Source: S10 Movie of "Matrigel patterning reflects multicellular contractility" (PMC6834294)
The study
The authors seed cultured cells on a soft layer of Matrigel extracellular matrix, film them by time-lapse microscopy, segment the images into cell-covered and cell-free areas, and compare the recordings with a computational model of cells and matrix. They also alter non-muscle myosin II, the motor that generates contractile force in cells.

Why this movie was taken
It compares two stably transfected clones of A431 human epithelial carcinoma cells. Left panel (A431-mutS100A4): cells overexpressing a non-functional S100A4 (Cys81Ser, lacking 13 C-terminal residues), the control. Right panel (A431-S100A4): cells overexpressing wild-type S100A4, a calcium-binding protein that binds non-muscle myosin IIA and interferes with its filament assembly. Phase contrast, 10x objective, no fluorescence shown. Both were seeded at 1600 cells/mm2, about 66% confluency. Images were taken about every 10 min; the printed clock runs from 0 to 24 h. Fields are stitched from tiles, so straight seams may be visible. Scale bar 500 µm.

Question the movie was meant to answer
How does the arrangement of the cells on Matrigel change over a day, and does it differ between the two clones?

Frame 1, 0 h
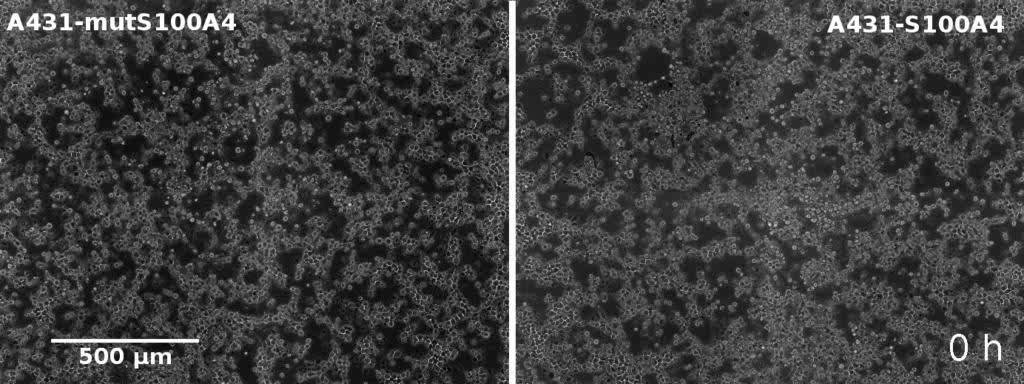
A431 carcinoma cells have just settled on Matrigel, a soft basement-membrane gel rich in laminin and collagen IV, and have not yet organised into a pattern. On such a gel, cells typically grip the matrix through integrins and one another through cadherin junctions. Actin bundles pulled by non-muscle myosin II filaments then load both kinds of contact. Because the gel yields, traction can displace it and carry neighbouring cells along, so contractility may shape the whole population as well as single cells.

The experiment probes that motor. Calcium-loaded S100A4 binds the myosin IIA heavy chain near its tail end and disfavours filament assembly, so the wild-type clone should transmit force differently from the control clone, whose truncated S100A4 is non-functional.

At 0 h most cells in both clones are still small and round, single or in short chains and loose clusters, with little sign of spreading; the close-up shows this in the control. Irregular cell-free patches of many sizes lie between them, as expected from random seeding at about 66% confluency. The S100A4 field has some denser areas and a few larger gaps, probably uneven seeding rather than a clone effect. No difference in organisation is yet evident, and phase contrast shows neither force nor myosin directly.

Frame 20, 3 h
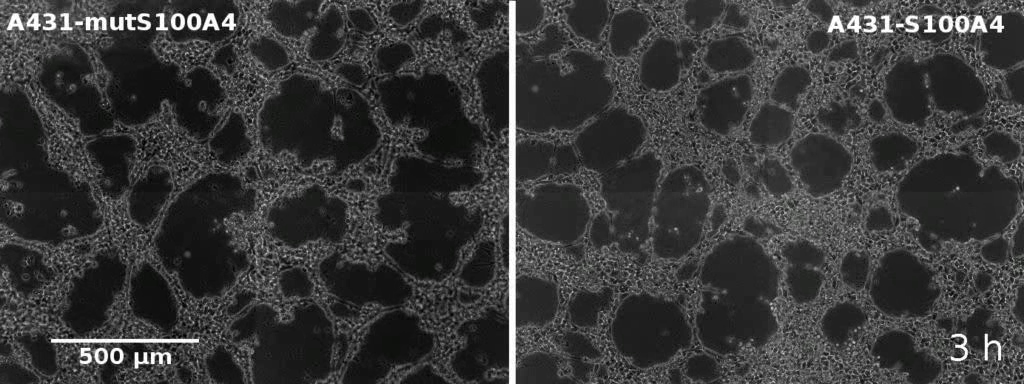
Both A431 populations have pulled themselves from scattered cells into connected networks around cell-free gaps. Small clusters join and pack closely within about the first hour; the gaps keep widening after that, some merging as the cells between them withdraw. In the control close-up, neighbouring clusters draw into a compact node with tapering strands. Three hours is too short for division to explain this, and the cells are regrouping, not disappearing.

Myosin II contraction, transmitted through cell-cell junctions and the yielding gel, probably drives the compaction. Inward-curving gap edges and straightened strands suggest tension, although active crawling and adhesion could contribute, and gel displacement cannot be seen here.

The clones differ so far in gap shape rather than in how far they have contracted. Cells cover about 64% of each field, the largest gap is about 0.075 mm² in each, and their bands are similarly broad. Control gaps have more ragged, irregular borders, whereas S100A4 gaps are rounder and smoother. Altered myosin IIA assembly may contribute to that, but so may chance differences between single fields. S100A4 expression has neither prevented nor clearly slowed network formation.

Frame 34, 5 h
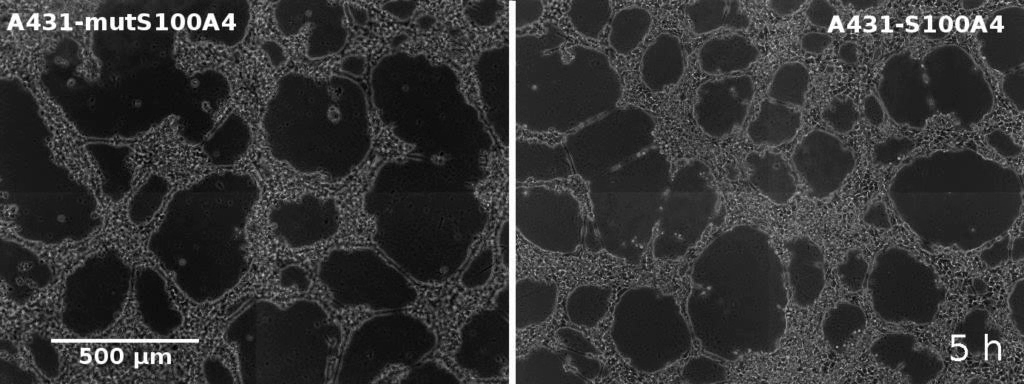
Both A431 networks are now coarsening more than forming anew, and at about half the pace of the first hours. In the control close-up, cells withdraw ragged protrusions around the large gap, so it rounds up while widening by about a quarter, whereas the smaller gap below it shrinks by a similar fraction and a narrow slit and a small gap nearby close. An isolated cluster inside the large gap contracts into a compact ball. Elsewhere in the control, cell bands between large gaps retract or thin to fine strands. In the S100A4 clone, several bridges are likewise reduced to taut-looking threads, and a two-lobed gap becomes one smooth, larger oval.

The tissue is behaving somewhat like a sheet with surface tension, probably from cortical actomyosin and cohesion between cells: small holes tend to close, while thin bridges between large ones lose cells to thicker regions. Gel recoil or crawling could also contribute. Cells still cover nearly the same share of the two fields, about 53% in the control and 56% in the S100A4 clone. S100A4 cells share this remodelling, so contractile function is probably not abolished.

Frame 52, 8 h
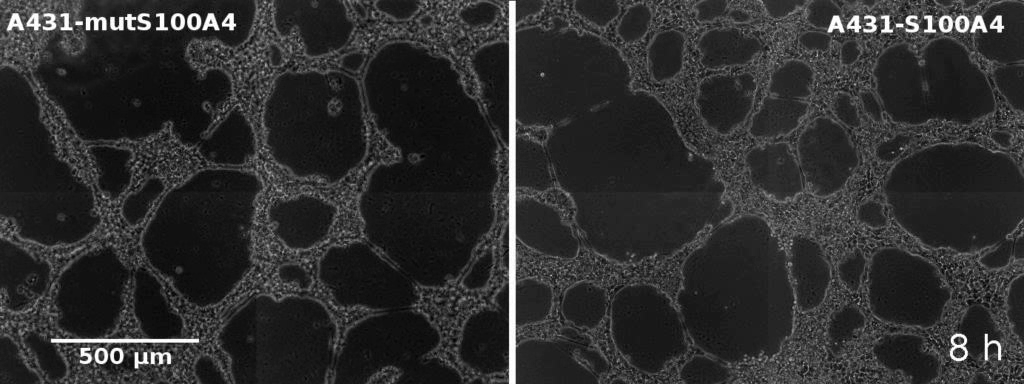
Both networks keep coarsening, now mainly by losing their weakest bridges, while the thick cell bands hold. In the S100A4 close-up, a thin bridge parts by about 6 h. Its stump shortens into the sheet on one side over the next hour or two, while a detached cluster travels to the opposite band and joins it by about 7 h. A second bridge also breaks up, so several gaps become one large opening whose ragged border smooths. The strand above it thins into separate cell groups still lined up across the gap, possibly held by fine processes or aligned matrix too faint to see.

Such slow withdrawal fits contractile, cohesive cells pulling against a viscous gel, or crawling along it, better than simple elastic snap-back. Control cells behave similarly: the remnant bridge between two large gaps withdraws to a pointed stump, while other fine strands persist. The largest gap is now about 0.29 mm² in each field and cells cover 45-47% of both, so the clones still do not differ in how far their gaps have opened.

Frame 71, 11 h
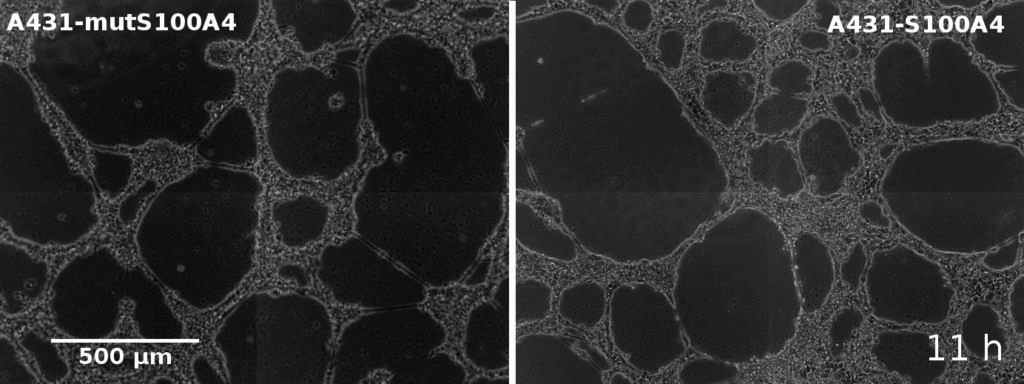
Both A431 networks are still coarsening, slowly, with the thick bands largely holding while nodes gather cells and weak links empty. In the control close-up, a node between several gaps draws in its pointed protrusion by about 10 h and becomes rounder and more compact. The cell bridge between the neighbouring band and the lower node thins meanwhile to a fine strand. Net tension along the node's border, probably from actomyosin and cohesion, could do both, as could cells crawling from strands into nodes.

Below, another control bridge fails abruptly at about 11 h. Its thinned neck holds until one frame and about 70 µm of it clears by the next, 10 minutes later; the stump then shortens more slowly and two gaps merge. A fast release followed by slow shortening fits a link under tension in a tissue that is partly elastic and partly viscous.

The S100A4 clone also removes projections: its largest gap loses the inward corner where the old strand attached and becomes a smooth oval, although a few strand cells remain stranded inside. In another gap, the interrupted strand shrinks to a tapered spur on one border. The clones begin to diverge in area: control cells cover about 38% of their field, S100A4 cells about 43%, with many small, rounded gaps persisting.

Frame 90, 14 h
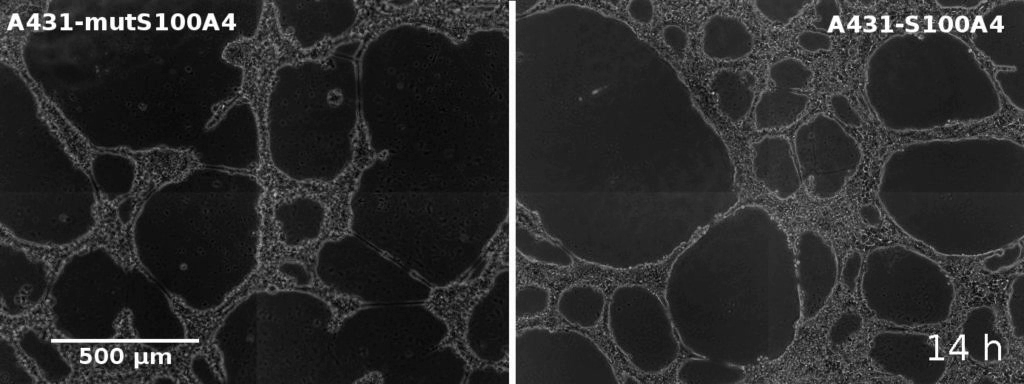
Both A431 networks keep removing loose ends and weak links. In the control, the strand trailing from a stump across the large gap breaks at about 12 h: within one imaging interval the thread is gone and the cell at its end springs back by about 50-60 µm. The stump then shortens into its band over two hours as a blunt bump, leaving a smoother border. At about the same time a bridge from the lower node thins and parts, so two more gaps join. A third control strand lets go of the left node by about 13 h and dangles from the opposite band, so its small gap joins a large one.

In the S100A4 clone, the tapered spur is absorbed by about 14 h, and a partition between two small gaps thins to a thread. The largest S100A4 gap also widens as its border strand and node withdraw outward. An elongated remnant near that strand drifts with it, without a visible cell link, while a remnant farther in creeps slightly toward the other border. Opposite motions would fit contractile cells drawing the gel toward each border, though crawling is possible. Removal of ends still suggests tension and cohesion in both clones; broad S100A4 sheets persist.

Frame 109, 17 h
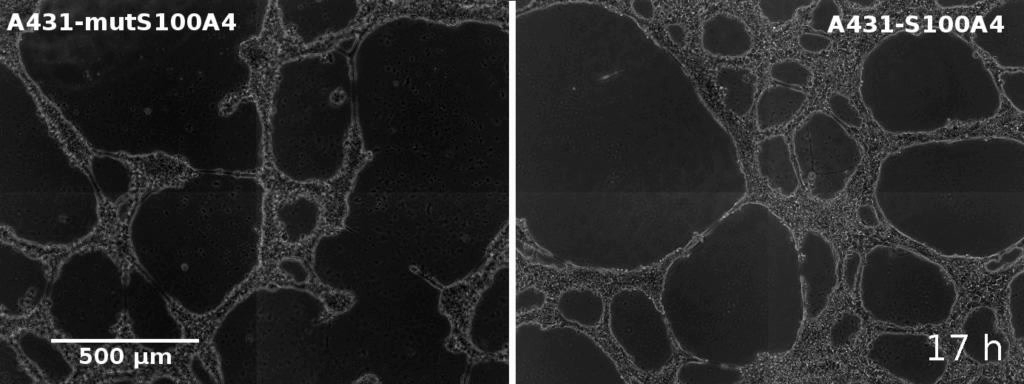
The control A431 network loses two more long bridges in sequence, while the S100A4 network changes less. The lower control thread to the neighbouring band, nearly 200 µm long, disappears within one imaging interval at about 15 h, although the cell bodies at its ends hardly recoil. The diagonal strand above it then thins near the central node, keeps a faint thread for about half an hour, lets go just before 17 h and shortens to a knob-tipped stump, so three gaps become one. Losing the first bridge may have shifted load onto the second, but independent thinning would look the same. The strand freed earlier shortens into a blunt club.

The control does not only retract. Where the bridge below the left node broke at 11 h, the node sends a tapered tip some 40 µm back along the old bridge's line, and by about 17 h a thin thread reaches the stump. Cells are probably extending along matrix left aligned by the first bridge, or along a residual fibre.

The control's thin bridge to the left node survives, and S100A4 thread-like partitions and broad sheets hold. The remnant deep in the largest S100A4 gap, slow before, now drifts about 20 µm per hour toward the sheet border; gel dragging or crawling could move it.

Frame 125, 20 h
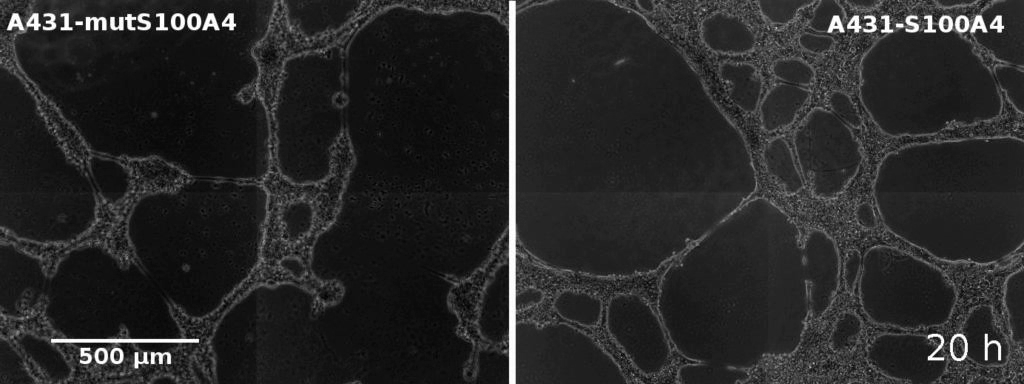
Both A431 networks keep coarsening slowly: small holes and loose ends disappear while attached bridges thin or part. In the control, the lower node shrinks around its enclosed hole, absorbs a small side bump and rounds its protruding stump into a knob. The free club on the opposite band also draws in almost completely. Border tension and cell-cell cohesion could explain these, with crawling as an alternative. The thread that had rejoined the left node's tip to the old stump fails just before 20 h; the stump loses about 50 µm within one imaging interval and the node's tip shortens over the next few, so even this rebuilt link carried tension. The bridge to the left node stays attached throughout.

The control's thin side strand swings inward until it meets the isolated cell ball, which moves only slightly. The strand has therefore probably slid over or lifted off the gel, or strained it only locally, so uniform gel dragging does not explain this movement.

In the S100A4 clone, the partition beside the large lower gap breaks into separate cell groups, still aligned, while broad sheets persist. This clone is therefore also still losing weak links, not arrested.

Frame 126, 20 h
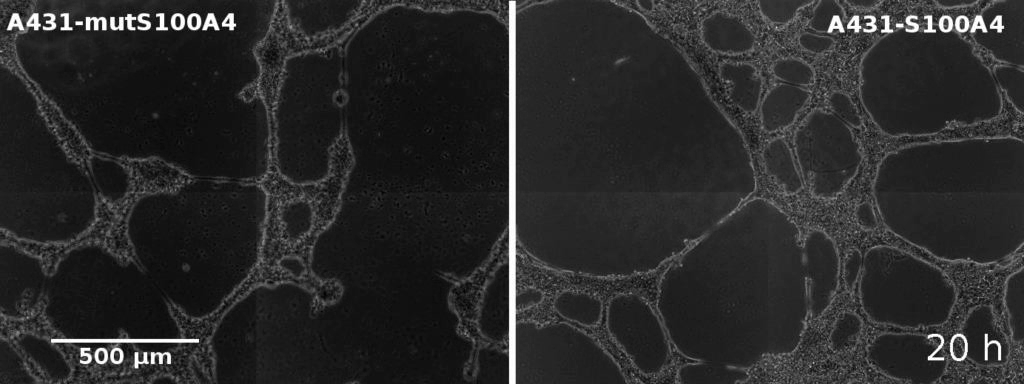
Neither A431 network rearranges visibly within this same clock hour; at most one or a few 10-minute imaging intervals have passed. In the control, the thin bridge to the left node stays attached and straight, the central node keeps its enclosed hole, and the cell ball remains on the side strand. In the S100A4 clone, the separated groups of the broken partition stay aligned without obvious recoil, and the thread-like partitions between small gaps still hold.

This pause fits slow coarsening, in which links thin and withdraw over an hour or more. Contractile pull is probably nearly balanced by cell-cell cohesion, adhesion to the gel and viscous drag, so the shapes hold briefly without contraction having stopped. Straight bridges are compatible with tension but do not measure it. So short a stretch cannot show a difference in remodelling rate between the clones, or that either has reached a final pattern.

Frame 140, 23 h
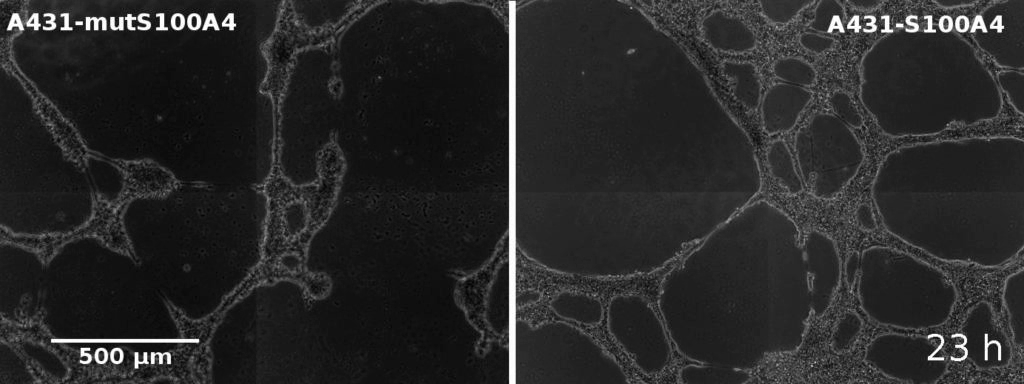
The control A431 network is reducing its last links to threads. The bridge to the left node empties of cells near the central node from about 21 h, leaving two cell stubs, but a faint thread still spans the opening. The stubs hardly shorten over the next two hours, which fits a link still holding and does not show that tension is low. The left node's other thin link, to the band below, is likewise drawn out to two sharp facing tips, and the thread between them fades toward 23 h.

On the side strand, the cell ball elongates along the strand axis and shifts toward the upper band. The link below it opens by about 22 h, and the lower cell cord shortens into a blunt club. Stretching before separation fits pull from both ends, though crawling is possible. A side bump on the upper node is also largely absorbed.

In the S100A4 clone, broad sheets and fine partitions mostly persist while the broken partition's separated groups change only slightly. Since 20 h control cells have given up several percent of the field and S100A4 cells about one percent. Fewer vulnerable links, rather than altered myosin alone, may explain this quieter interval.

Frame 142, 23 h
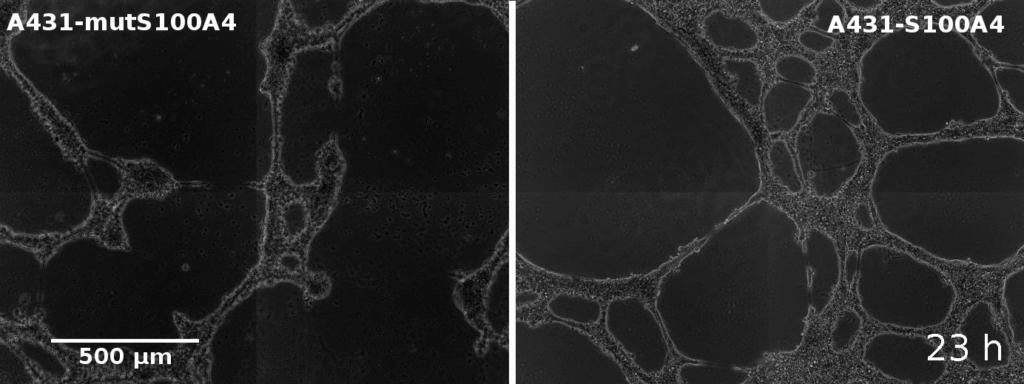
The control A431 network releases stored tension abruptly at one site, the left node's link to the band below. The node and the band had ended in two sharp cell tips, pointing at each other across a gap with no visible cell link. Within about one 10-minute imaging interval both tips spring back in opposite directions, by some 50-100 µm, into blunt corners, then barely move in the next frame. A thread between them was still faintly visible half an hour earlier, so a finer remnant, a cell process or a strand of aligned matrix, probably still joined them and snapped; simultaneous detachment from the gel is less likely. Crawling would hardly withdraw both at once and then stop, so this looks like elastic recoil of cells held under actomyosin tension.

This resembles the sudden failures seen earlier in the control, but here both cell-bearing tips recoil. The tissue evidently stores elastic tension in links that last for hours, although most of its reshaping is slow.

The S100A4 network's sheets, fine partitions and separated cell groups show no clear rearrangement, but about 20 minutes without a break cannot show that it carries less tension.

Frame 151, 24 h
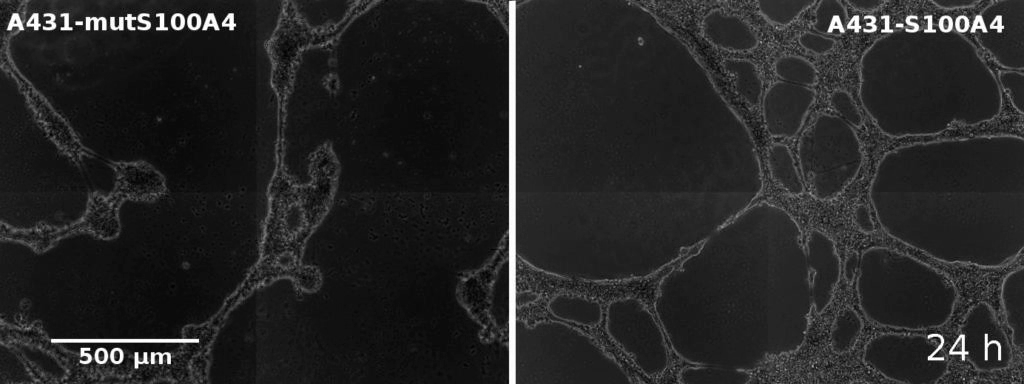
Two more control links release abruptly, in addition to the one just before. The bridge between the left and central nodes still has a fine dark thread joining its two stubs at the end of the 23rd hour. At 24 h the thread vanishes and the central node's stub shortens, while the left stub keeps its length; one imaging interval later the left stub collapses into its node. The link therefore failed while its cells were still under tension, and its two ends relaxed one after the other. Near the end, the left band's downward tip blunts within about one interval as its opposite fine stump fades, again like a shared link snapping.

Slower contraction follows: the left node absorbs its stub and rounds, as do the corners released earlier, while the central node's lower hole shrinks almost shut. Border actomyosin and cohesion probably drive this.

S100A4 cells keep broad sheets, fine partitions and separated groups almost unchanged, and the stretched remnant in their largest gap rounds into a small ball. After a day both clones form networks, but control cells cover about 19% of their field and S100A4 cells about 31%. Coverage had matched until about 8 h, so a gross seeding difference is an unlikely sole cause, but these are single fields.

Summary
A431 carcinoma cells turn a scattered population into a network by pulling on neighbours and, probably, on the soft gel beneath them. Actomyosin contraction, cell-cell cohesion and gel yielding can explain this together, though crawling may contribute and no force is measured. At 0 h both clones are small, round cells and loose clusters. By 3 h they have compacted into connected bands around cell-free gaps, too fast for division to explain. From about 5 h the networks coarsen: borders smooth, some small holes close, thin bridges part and gaps merge, while thick bands hold. Up to about 8 h the two clones keep pace, covering nearly equal shares of their fields. After that the control continues: its thin links fail one after another from about 11 h, several within a single 10-minute interval, and free ends and nodes then shorten over hours, as in a tissue that is partly elastic and partly viscous. S100A4 cells remodel by similar steps but slow down, and after about 20 h their broad sheets and fine partitions change little. By 24 h the control is reduced to narrow strands and rounded nodes.

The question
The movie answers the first part clearly: scattered cells at 0 h become networks by 3 h, which coarsen through 8, 17 and 24 h. The second part has a clear description but no proven cause. At 3 h cells cover about 64% of both fields and at 8 h 45-47%, with largest gaps equal at both times; only gap shape differs, with rounder gaps in the S100A4 clone. The clones then diverge: 33% against 38% at 14 h, 26% against 34% at 20 h, and 19% against 31% at the end, control first. The S100A4 clone keeps broader sheets and many small gaps, although its largest gap is as big as the control's, so largest-gap size does not separate them. In the same paper's inhibitor movie, two untreated A431 fields cover 28-30% at 21 h but differ more than twofold in largest gap, while blebbistatin and Y27632 fields still cover about 65-67%. The S100A4 difference is thus in the direction of reduced contractility but much milder. Matched early coverage argues against gross seeding differences, but with one field per clone and no view of myosin or force, the movie cannot assign the difference to altered myosin IIA. Replicate fields with matched cell counts would be needed.

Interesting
1. Control links often fail within one 10-minute interval (about 11, 12, 15, just before 20, and 23-24 h), whereas stubs and nodes shorten over hours. A bridge whose cells had parted was still spanned by a faint thread before it released at 24 h. Fine processes or aligned matrix may hold elastic tension. The two speeds are clear; the cause is uncertain. Laser-cutting bridges with and without blebbistatin, with the matrix labelled, would test it.

2. After one control bridge broke at 11 h, the node sent a tapered tip back along the same line and a thread reached the old stump by about 17 h, only to fail again just before 20 h. Cells may follow matrix aligned by the first bridge. The regrowth is clear; its guide is a guess. Imaging labelled laminin or collagen IV along broken bridges would test it.

3. Remnants inside the largest S100A4 gap drift in opposite directions, each toward its nearer border (from 11 h), one of them at about 20 µm per hour, without a visible cell link. The control's cell ball hardly moves as a strand swings to it (17-20 h). Gel dragging may be local, or the cells may crawl; confidence is moderate to low. Fluorescent beads in the gel would show its displacement.

4. Control cells cover less than half the area at 24 h that they covered at 8 h. They may pile into thicker nodes, leave the field or die. The loss of area is clear; its cause is unknown. Nuclear labelling, confocal depth imaging and a death marker would distinguish these.

